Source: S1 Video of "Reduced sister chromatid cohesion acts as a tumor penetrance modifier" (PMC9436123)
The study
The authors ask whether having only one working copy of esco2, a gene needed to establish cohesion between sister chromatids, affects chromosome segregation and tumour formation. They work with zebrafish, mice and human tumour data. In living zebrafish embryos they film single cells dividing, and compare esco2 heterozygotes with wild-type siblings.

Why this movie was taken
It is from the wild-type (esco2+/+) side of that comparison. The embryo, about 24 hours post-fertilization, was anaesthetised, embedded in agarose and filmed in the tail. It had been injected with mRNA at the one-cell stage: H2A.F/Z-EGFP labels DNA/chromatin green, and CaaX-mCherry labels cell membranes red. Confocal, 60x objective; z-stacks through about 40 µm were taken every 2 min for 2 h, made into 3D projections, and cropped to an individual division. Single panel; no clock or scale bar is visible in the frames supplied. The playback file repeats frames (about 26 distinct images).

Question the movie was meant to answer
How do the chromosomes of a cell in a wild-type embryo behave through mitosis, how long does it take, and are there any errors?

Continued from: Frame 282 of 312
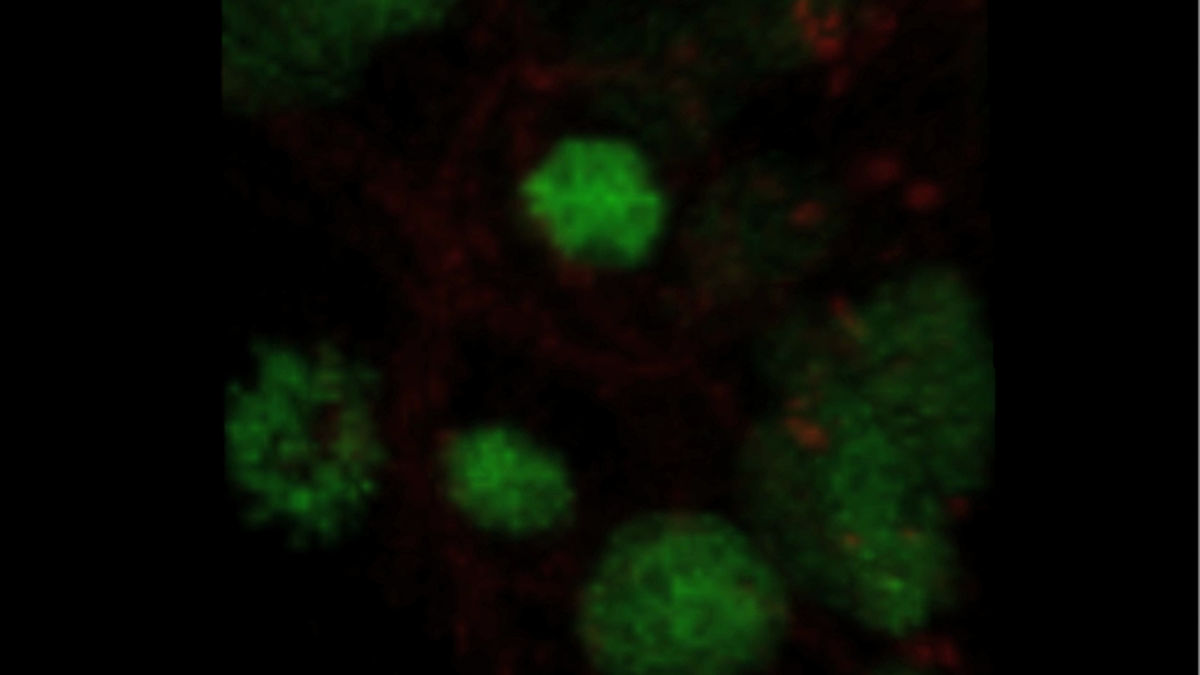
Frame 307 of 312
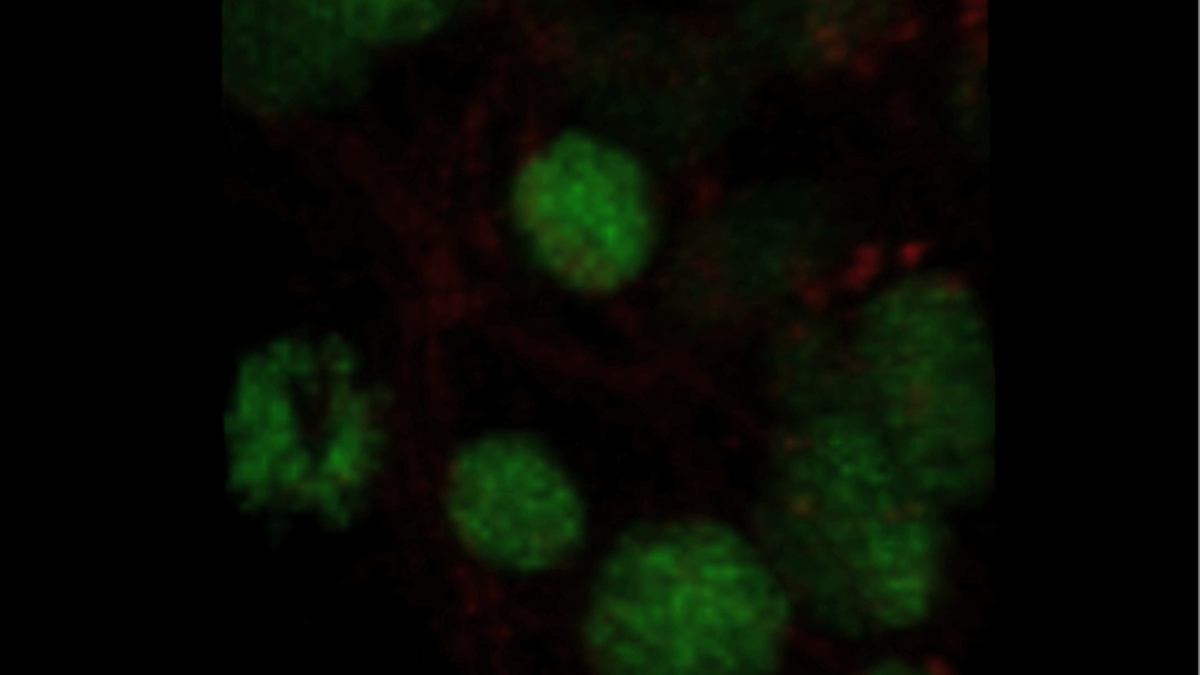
The two daughter cells are rebuilding interphase nuclei, about 38 to 40 minutes after the mother's envelope probably opened. Over roughly 4 minutes both chromatin masses swell and round up with smoother edges, while H2A.F/Z-EGFP dims and becomes finely mottled, so the same histones now fill more volume. Condensin release and protein import through re-formed nuclear envelopes probably drive this decondensation. The daughter nearer the oval neighbour expands most, by about 30% in projected area against about 13% for its sister, which narrows the size difference noted earlier. It remains the smaller and dimmer of the two, so depth or tilt is the likelier reason but equal segregation is not proved by brightness. Membrane still separates the daughters, and no micronucleus or bridge is visible, so this wild-type division ends without a detectable error despite its late-congressing piece.

The oval neighbour has probably moved from prophase into prometaphase. Its strands sharpen, then gather into a ragged ring around a long chromatin-free gap. In other vertebrate cells, chromosomes ring the nascent spindle this way, but without labelled microtubules or envelope, late prophase remains possible.

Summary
A dividing cell keeps its replicated sister chromatids joined by cohesin until every kinetochore pair is attached to opposite poles; separase then cuts the cohesin. Assuming each distinct image is 2 minutes, the movie covers about 48 minutes. The central cell condensed its chromatin by about 6 to 8 minutes, and its nuclear envelope probably broke down at about 8 to 10 minutes. Its chromosomes gathered into a rosette-like array, then moved to the cell's middle as a ragged bar with one outlying piece, then formed a single compact mass that turned within the rounded cell. Sisters parted abruptly at about 34 to 36 minutes, 26 to 28 minutes after envelope breakdown, and the two sets moved apart as similar bars, at first with dim trailing chromatin between them that had cleared 2 minutes later. A furrow formed within about 4 minutes of anaphase, and both daughters had smooth, decondensing nuclei by the end. Cohesin, microtubules and the checkpoint are unlabelled, so their roles are inferred from other work. The oval neighbour entered mitosis near the end.

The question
The movie answers clearly for this one cell and only partly for wild-type embryos. The chromosomes congressed (frames 88 to 191), stayed together until anaphase (229), separated into two sets (244) and formed two nuclei (307). From probable envelope breakdown to anaphase took about 26 to 28 minutes, and to re-forming nuclei about 38 to 40, each uncertain by a few minutes because of the sampling interval and unlabelled envelope. That is slow: an earlier zebrafish study with the same type of labels and stage gave a wild-type average of 21 minutes from envelope breakdown to re-formation, with all 11 scored wild-type divisions normal (PMC4527282). This cell should therefore not be taken as the standard for timing. One piece lay off the plate at frame 150 but was not seen again; no lagging chromosome or bridge lasted beyond early anaphase, and no micronucleus was visible. A brief or dim error could be missed. One division cannot give an error rate or show what losing an esco2 copy does.

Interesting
1. The chromosome array turned by about 45 to 50 degrees in projection shortly before anaphase (frames 191 to 216). This may be cortical dynein orienting the spindle to set where the daughters lie in the tissue. Chromatin also rotates during the long arrest of esco2-null cells (PMC4527282), so turning alone would not mark a cohesion defect. I am fairly sure it turned, but unsure of the cause or purpose. Label microtubules and centrosomes, track the axis in 3D, and disturb LGN/NuMA or dynein.

2. A piece of chromatin holding roughly 2 to 3% of the array's signal, about one or two chromosomes, lay off the plate at frame 150 and was gone at the next time point. It may be a late-congressing chromosome, suggesting that brief misalignment belongs to normal division and could help explain this cell's long wait; overlap or a hidden arm is possible. Confidence is moderate. Film faster with labelled kinetochores, and count such pieces in many wild-type cells.

3. The oval neighbour began condensing after the central cell's anaphase and ended as a ragged ring with a clear centre (307). The ring could be chromosomes around a nascent spindle; the timing may be coincidence. Confidence is moderate for the ring and low for linked timing. Label the spindle and envelope, and compare neighbours' mitotic timing with chance using FUCCI reporters.

